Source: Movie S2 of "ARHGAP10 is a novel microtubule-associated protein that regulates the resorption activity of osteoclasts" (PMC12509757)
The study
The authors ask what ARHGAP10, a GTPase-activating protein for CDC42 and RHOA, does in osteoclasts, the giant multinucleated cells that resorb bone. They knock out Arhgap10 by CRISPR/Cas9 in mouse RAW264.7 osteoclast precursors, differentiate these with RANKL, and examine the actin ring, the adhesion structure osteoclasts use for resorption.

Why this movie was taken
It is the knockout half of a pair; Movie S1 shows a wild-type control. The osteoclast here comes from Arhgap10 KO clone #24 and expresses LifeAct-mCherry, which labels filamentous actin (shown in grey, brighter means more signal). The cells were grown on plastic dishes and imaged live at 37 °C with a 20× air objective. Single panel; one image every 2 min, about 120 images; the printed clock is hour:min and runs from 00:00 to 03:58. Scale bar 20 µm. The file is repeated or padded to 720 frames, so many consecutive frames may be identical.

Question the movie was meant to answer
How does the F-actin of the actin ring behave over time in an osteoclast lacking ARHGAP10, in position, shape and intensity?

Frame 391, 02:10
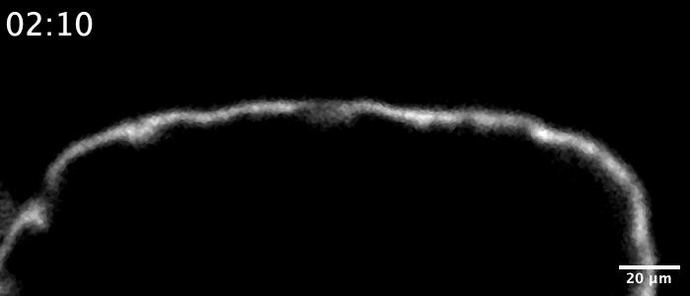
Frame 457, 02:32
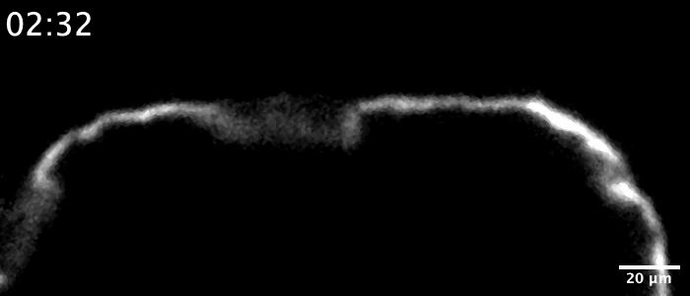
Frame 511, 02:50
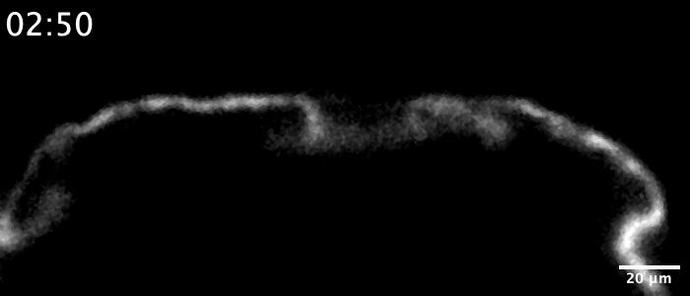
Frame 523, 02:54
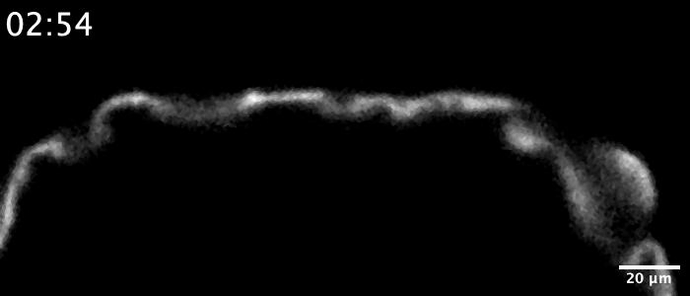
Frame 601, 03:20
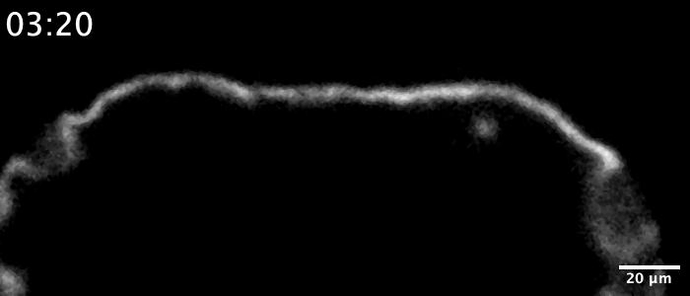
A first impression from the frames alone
Loosened zones have a front and a back, and the polarity flips with travel direction. Seen: in leftward-moving zones (02:28, 02:32, 02:36, 03:10, 03:44, 03:50, 03:58) the trailing right end carries a dense hook or inner F-actin clump, and the leading left end often merges more gradually into the narrow belt. When zones run the other way (02:08, climbing toward the crest; 02:50, heading to the right flank) the dense hook is at the left end, again trailing. One still image may therefore predict direction. Inference: the two ends reflect different processes, with gradual loss or inward departure of podosomes ahead and abrupt outer reassembly behind. Independent, staggered turnover bouts would not readily give a direction-dependent shape, so this supports a true travelling wave. Some early gaps (00:46, 01:42) are hooked at both ends, so the rule may hold only for moving zones.

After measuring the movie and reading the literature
Gaps in osteoclast actin ring have trailing clumps
In one knockout osteoclast, loosened stretches of the actin ring move along the cell edge and mostly carry more inner actin at their trailing end (38 of 46 scored stretches), a rule that is strong for leftward moves and unproven for rightward ones.

The first reader proposed that moving loosened stretches of this knockout osteoclast's actin ring carry a dense hook at the trailing end, and that the hook changes side when direction reverses. The first half holds in this one cell; the second is not confirmed for the period named.

What fails comes first. After 02:08, rightward-moving zones had the clump on the left in only 3 of 7 by blind score and 7 of 15 by automatic score. On the right-hand limb there was no rule (6 of 10). Belt sharpness did not show a gradual front and abrupt back, and peak-brightness scores failed.

What holds: I segmented zones on a straightened border and took direction only from the neighbouring images. Scored blind to mirroring and order, the denser end was trailing in 38 of 46 zones and 35 of 42 on re-scoring; I was not naive to the movie. Leftward zones gave 29 of 32, rightward 9 of 14. Mean actin more than about 6 um inside the edge agreed, 47 of 65, and the correlation over all zones (0.33) exceeded a time-shift null (maximum 0.19). Clump frequency differed between directions with a block-bootstrap interval of 0.09-0.65, so side does depend on direction, with early reversals carrying much of that; clump side predicted the next displacement in 46 of 63.

Travel is real in this cell: successive steps agree 80 to 40, against 43 to 48 in the wild-type movie. At the crest the late pattern shifts about 33 um per image, sampled too sparsely to exclude a faster, reversed motion.

Mechanism was tested in part. Under a tight belt, inner actin is higher just after loosening than just before (11.3 v 8.6, interval of difference 1.3-4.4), as expected if it is residue left while the edge belt re-forms. The same holds in wild type (9.5 v 5.8), so residue is ordinary belt behaviour; in these two movies the difference is that loosening travels in the knockout. Against it, knockout positions that were neither were as high (12.0), and the gap is small late. Whether the residue is old or new podosomes, what drives travel, and whether ARHGAP10 loss causes it are untested: one knockout and one wild-type cell.

The source paper's Fig 4, supplement and text passages report only reduced two-minute overlap. The nearest paper opened, PMC5550915, has osteoclast travelling waves outside podosome areas and brief belt flows. What is left is a modest addition: belt loosening that runs along the edge, trailed by inner actin.

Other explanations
1. Handedness or position default (right clump is usual in this cell). For: leftward travel dominates late, and late rightward zones are 3/7 and 7/15. Against: permutation within position thirds p=0.0005, partial r 0.51, direction difference CI 0.09-0.65, early rightward 6/7 blind and 7/10 automatic. About 0.2 as the main cause.
2. Sampling alias: a true period near 2.7 min would reverse the apparent direction, so the clump would lead. Published belt and actin oscillations are 1-3 min (PMC5550915). Against: residue after loosening also appears in the non-travelling WT. Only faster imaging can exclude it. About 0.1.
3. Independent staggered bouts: would not give 80 v 40 persistence or exceed the time-shift null. About 0.05.
4. Scoring artefact: non-naive rater, and the successful automatic metric was one of several. Against: hidden mirroring and time-shift null. About 0.1 as the whole effect.

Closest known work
Nearest: PMC5550915 (opened, passages): RAW osteoclasts with EGFP-actin show short-lived directional flow in belts, 1-3 min oscillation, and travelling waves in podosome-free areas. What is left as new: loosening that runs along the belt itself, with a trailing inner clump.
PMC8639228 (opened, passages): Tubb6 KO, unstable LifeAct belt by 3-min overlap; same lab and assay, no travel or end polarity in the passages read.
PMC5979552 (opened): review proposing actin waves in sealing-zone formation; conceptual.
PMC9255968 (opened): local synchrony of cores, about 100 s, smaller scale, on bone.
PMC10202956 (opened): podosome-cluster waves in dendritic cells; not around the edge.
PMC1779809 (opened): rapid reorganization of sealing zones on bone.
PMC10834693 (word search only, no match); PMC3900720 (opened): nothing similar.
PMC7140849 (abstract only): theory of propagating adhesion waves.

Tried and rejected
Peak deep-intensity hook scores: 36/65, rho 0.17; 35/61, rho 0.21; rho 0.04-0.14. Belt-sharpness asymmetry: rho -0.16 overall, -0.30 late, so 'gradual front, abrupt back' of the belt is rejected as stated. Whole-border lagged correlations: noisy, low, region-dependent. Late flip: 3/7 and 7/15. Right-hand limb: 6/10. WT trailing rule: p=0.21 at the main setting. KO 'neither' positions as high as residue positions. The first typed blind list had two labels swapped and the copy in a check lost an item, so that agreement figure is discarded; a check is the correct run, total unchanged.

